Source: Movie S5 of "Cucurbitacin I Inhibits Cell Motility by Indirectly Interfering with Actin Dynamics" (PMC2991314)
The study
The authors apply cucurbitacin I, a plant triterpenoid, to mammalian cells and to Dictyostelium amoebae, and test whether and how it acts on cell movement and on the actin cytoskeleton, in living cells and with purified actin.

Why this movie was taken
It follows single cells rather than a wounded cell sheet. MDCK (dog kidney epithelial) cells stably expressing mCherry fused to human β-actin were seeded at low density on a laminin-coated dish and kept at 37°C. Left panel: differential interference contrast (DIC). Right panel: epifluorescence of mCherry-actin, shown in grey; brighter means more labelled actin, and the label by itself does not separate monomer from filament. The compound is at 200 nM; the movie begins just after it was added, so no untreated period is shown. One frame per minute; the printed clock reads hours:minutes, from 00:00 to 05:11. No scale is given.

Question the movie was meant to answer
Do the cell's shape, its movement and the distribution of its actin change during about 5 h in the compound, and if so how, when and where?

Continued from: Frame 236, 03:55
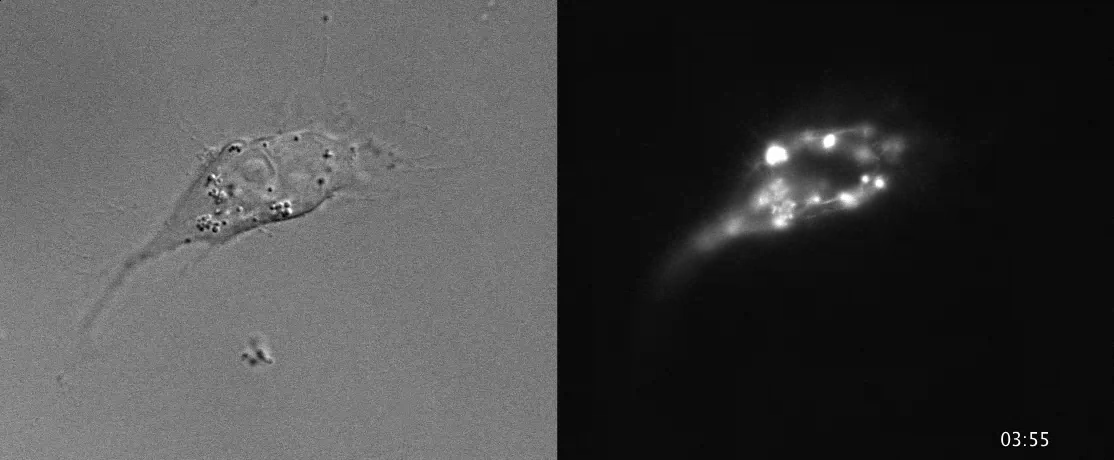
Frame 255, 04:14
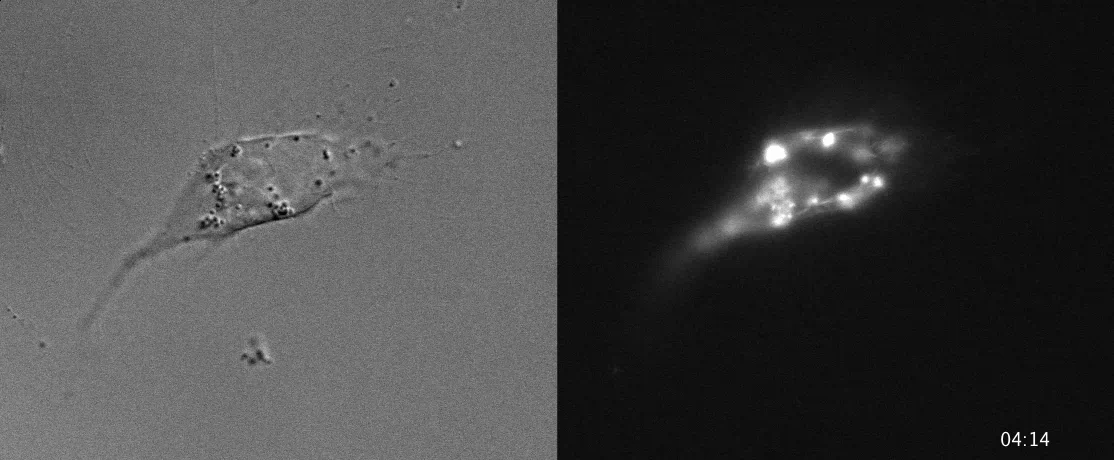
The cell is in a mechanical standstill in its body while its long, thin outgrowths stay mobile. Over nearly 20 minutes the largest clump, its front neighbour, the flank strand and the lacy cluster by the granules keep their places, and the paired front foci at most draw slightly closer. Such stability means little net assembly or transport of the aggregated actin, but it cannot show whether individual filaments still exchange subunits.

In DIC, several threads around the front, and others beyond the tail side, carry round beads at their ends or along them, and these change position within minutes. They are probably flexible membrane tubes with local swellings, perhaps supported by microtubules, since most show little mCherry-actin. One long front thread does carry a faint line of label between about 03:59 and 04:12, so it probably contains some actin. Faint specks come and go near the tail thread's far end, but similar specks also cross the medium away from the cell, so they may be drifting debris. The tail remains extended and the body does not migrate, so some adhesion persists.

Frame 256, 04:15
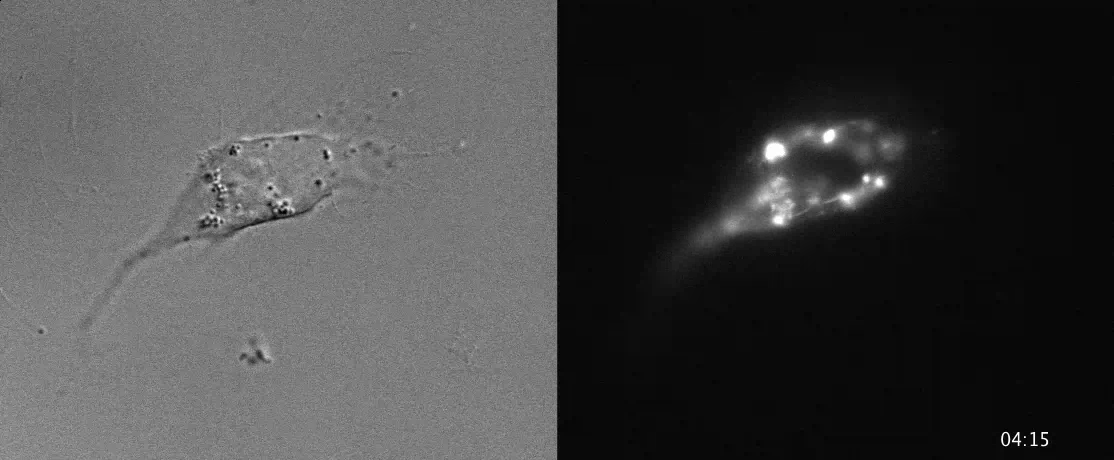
The cell keeps its collapsed actin arrangement through this minute, with no convincing new contraction or assembly. The largest clump, its front neighbour, the paired front foci and the lacy cluster by the granules all stay in place, and in DIC the body outline and extended tail are unchanged.

Within the network, the strand linking the flank clumps looks finer and crisper while the focus beside it blurs, and the lower end of the lacy cluster looks like one compact spot. These opposite, simultaneous changes fit a small focus shift through structures at different heights better than a minute of fusion and disassembly.

The faint speck near the tail thread's far end is gone after a single frame, as expected of debris or of something passing through focus rather than of a fixed actin cluster. A faint speck now shows beyond the front, perhaps in an outgrowth. DIC threads are also harder to trace, so their loss cannot be inferred.

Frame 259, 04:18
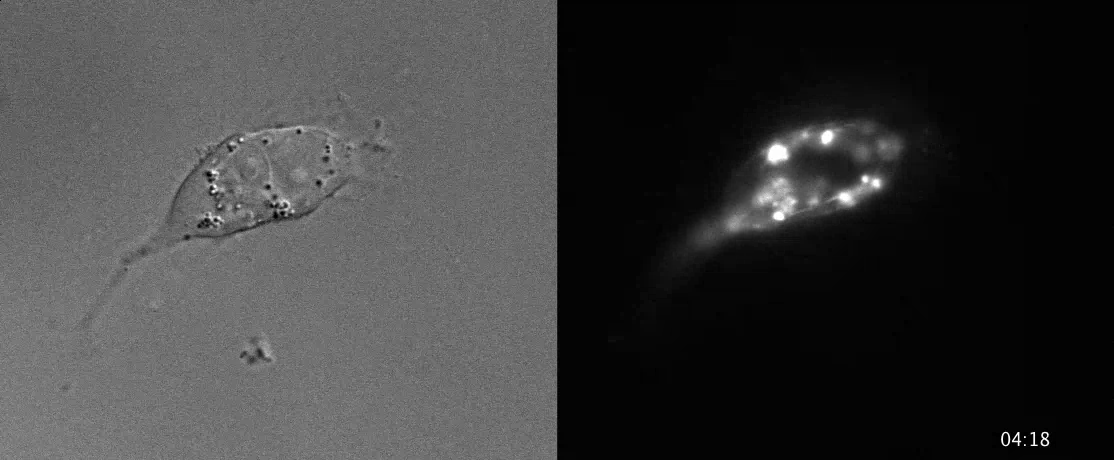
The cell's collapsed actin network stays at rest. The largest clump, its front neighbour, the paired front foci and the lacy cluster by the granules all keep their places. The strand along the opposite flank reads as slightly more continuous, and the compact focus at its tail-side end is sharper, but focus can account for both.

By 04:18, DIC abruptly shows a smooth, convex body flank behind the largest clump where the edge had looked nearly straight. Faint mCherry-actin haze already filled that area at 04:17 and the clumps did not move, so the cell body is probably domed, with a different height now in focus, rather than newly swollen.

The same view shows a curved boundary between the two rounded nuclear compartments, each with its nucleolus-like body. Both compartments were present at 00:00, so the cell was probably binucleate before treatment and failed division in the compound is unlikely to explain it. The beaded front thread is no longer traceable, but refocusing prevents calling this retraction.

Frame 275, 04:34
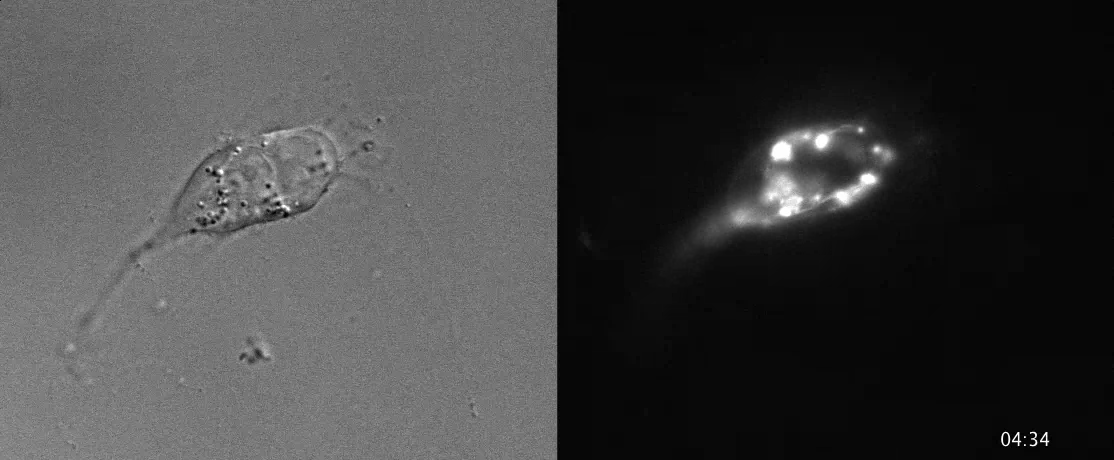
The cell makes one more inward adjustment of its actin, then comes to rest. Between about 04:17 and 04:22, the gap between the largest clump and its front neighbour shrinks by roughly a quarter, and the paired front foci across the nuclei close up, reading as one elongated body by about 04:23 and staying so. Residual myosin tension may be pulling linked aggregates together. However, focus changes at the same time, as hazy front patches sharpen into spots, so neither the size of the step nor true fusion is certain. After that the main clumps hold.

A fine actin strand from the front neighbour to a small focus at the front edge of the nuclear zone becomes clear by about 04:29 and persists. It probably comes into focus rather than being newly built, since traces were visible earlier.

In DIC a very long, beaded thread curves far beyond the front, so the untraceable threads at 04:18 need not have retracted. The boundary between the nuclei remains visible. The tail still holds and the body does not migrate.

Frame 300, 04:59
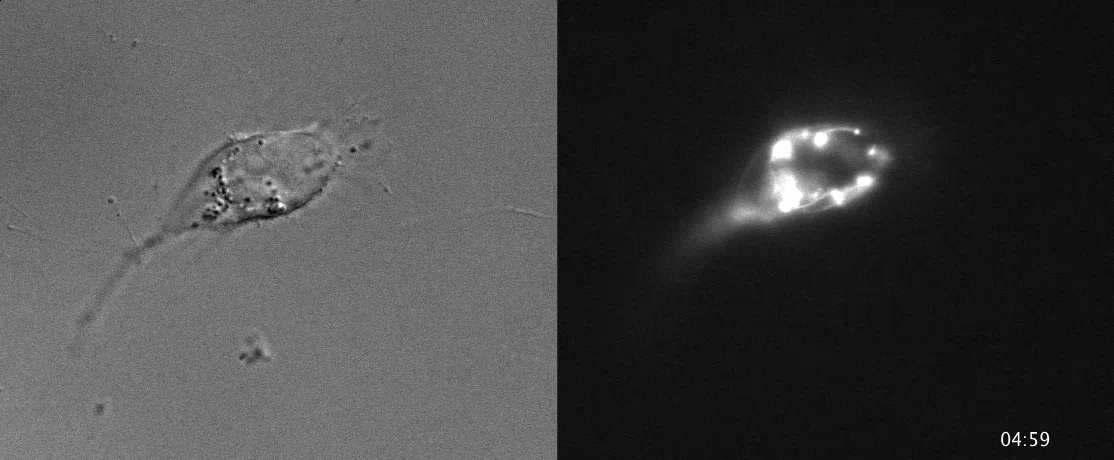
The cell's collapsed actin network stays nearly still, apart from a small inward shift at the tail base. Between 04:34 and about 04:46, the compact focus at the tail-side end of the flank strand moves slightly toward the nuclei and then stops, probably under residual myosin tension. The cluster beside the granules looks as though it fills into one bright mass, but the fluorescence background rises and the cluster's signal saturates over the same minutes, so the gaps are at least partly filled by glare. Neither fusion nor actin gain is established. In DIC the granules there look slightly more tightly grouped, perhaps carried by the same shift.

The paired front foci continue to read as one elongated body. The strand ahead of the largest clump's neighbour reads as a more continuous arc, and the opposite flank strand as two lines, which brightness or focus could explain. Long threads beyond the front and a beaded one at the tail base become visible in DIC, so the periphery stays mobile. The tail holds and the body does not migrate.

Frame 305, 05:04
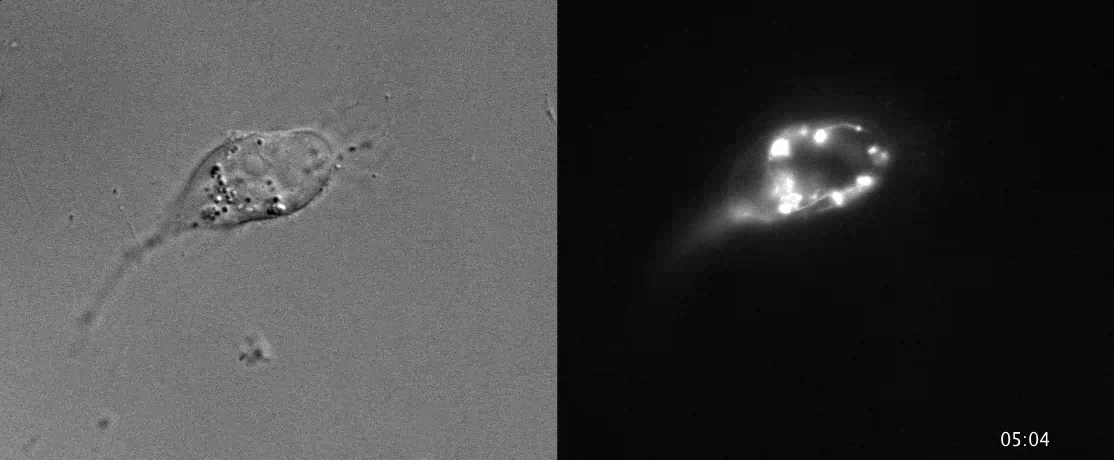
The cell's collapsed actin network remains at rest. The largest clump, its front neighbour and the flank strands keep their places, so there is no convincing new contraction. By 05:04 the whole mCherry-actin image and its background are darker, and with less glare the mass beside the granules resolves into a compact focus, smaller lobes and dimmer haze. The aggregates there are therefore probably packed together while staying separate, as stable actin clusters would.

The paired front foci across the nuclei still read as one elongated body, while two smaller spots at the very front of the body, hazy before, are now distinct. Whether the larger pair has fused or merely touches cannot be told at this resolution.

In DIC, a long thread far beyond the front tilts progressively steeper over several minutes. It probably bends passively in the medium, though it cannot be traced to the cell here. Granules at the tail base look slightly looser, from small movements or focus. The tail stays extended and the body does not migrate, so some adhesion persists.

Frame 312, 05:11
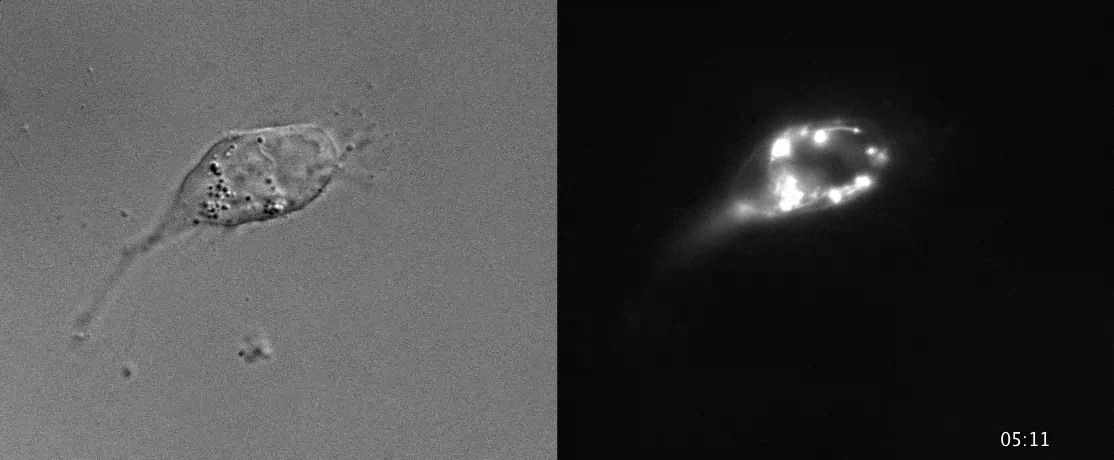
The cell ends the movie at rest, its actin still held in separate aggregates. From 05:04 to 05:11 the largest clump, its front neighbour, the elongated body formed by the paired front foci and the two flank clumps keep their places. The mass beside the granules looks fuller and the flank strand thicker, but DIC refocuses from about 05:08, sharpening the boundary between the nuclei and then the tail tip, so neither change shows new assembly. The tail still reaches its far end, so some adhesion survives.

Over five hours, this cell's actin formed foci from about 00:20 and clumps by 00:54, and its cables broke around 01:15. Compaction then slowed, with the front margin lost and no migration. This order fits disturbed filament turnover, with myosin probably gathering filaments that persist. One cell without an untreated period cannot prove that cucurbitacin I caused this, nor show whether it acts on actin directly.

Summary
A crawling MDCK cell balances actin assembly at its front, filament disassembly, myosin II tension and adhesion. At 00:00 this cell, probably binucleate, has a broad, thin margin, side cables and a flat-tipped tail. Protrusion continues for about ten minutes on the tail's flank but not at the front. Actin foci appear from about 00:20 and become clumps by 00:54, while the front of the body flattens. The share of label in bright structures rises from about a tenth to a third by 01:20 and then stays level, so most actin that will aggregate has done so by then. By 01:07 the front margin has lost most of its actin haze, and the side cables break or shorten between about 01:13 and 01:18. Front-corner and tail actin give way from about 01:30, and compaction then slows, with brief further tightenings at 03:06 to 03:16 and about 04:17 to 04:22. By 04:15 to 05:11 the remaining bright actin is mostly separate clumps around an actin-poor nuclear region. The body has drawn in to a compact oval, while a thin tail remains attached. Probably filament turnover fails while myosin gathers persistent filaments. How cucurbitacins do this is disputed: other work proposes Rho and VASP signalling for cucurbitacin B [PMC3972149] and direct binding of cucurbitacin I to actin monomer [PMC10867458].

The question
Partly answered. Shape: yes; the front margin is already reduced at 01:07, the tail and body are narrower at 02:45, and the cell is a compact oval with a thin tail by 05:11, its labelled area down by about two fifths. Actin: clearly yes; cables and diffuse signal at 00:00 give way to foci and clumps throughout the cell at 01:07, then to fewer, larger clumps mainly around the nuclei at 02:45 and 05:11. Movement: the front margin stops advancing and is lost, and the cell does not migrate, but its normal speed is unknown. With one cell and no untreated period, this movie alone cannot show that cucurbitacin I is the cause. The study's wound movie (Movie S1) supports it: mCherry-actin MDCK cells imaged for 5 h without compound form no such clumps, then develop foci within about two hours of 200 nM. Exposure and focus changes limit the measurement of actin amounts, and the label cannot separate filament from monomer.

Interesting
1. About 20 minutes pass before clear foci appear. This could reflect an indirect pathway, gradual accumulation of filaments or slow uptake. Slow uptake is less likely, because in the study's B16-F1 movie (Movie S3) lamellae stop advancing within about a minute of the same dose, though that is another cell type. The delay is fairly certain, its cause unknown. Washout, vehicle controls and photobleaching of mCherry-actin, to measure subunit exchange before and after foci form, would help separate these.

2. The tail stays extended after most of its bright actin is gone, while granules spread along it at 00:00 lie mainly beside the nuclei at 05:11. Microtubules may hold the tail and carry granules inward, though contraction could also sweep them, and in other cells cucurbitacin I weakly alters microtubules after about 4 h [PMC5452965]. The redistribution is fairly certain, the mechanism a guess. Labelled tubulin, lysosome markers and nocodazole would test it.

3. Long threads, beaded at times, surround the cell, most with little detectable mCherry-actin. They may be retraction fibres or new membrane tubes, perhaps with microtubules inside. The tail's thread reaches beyond the original tail end, so some growth is likely, but focus leaves its amount uncertain. A membrane dye with z-stacks, plus labelled tubulin, would distinguish these.

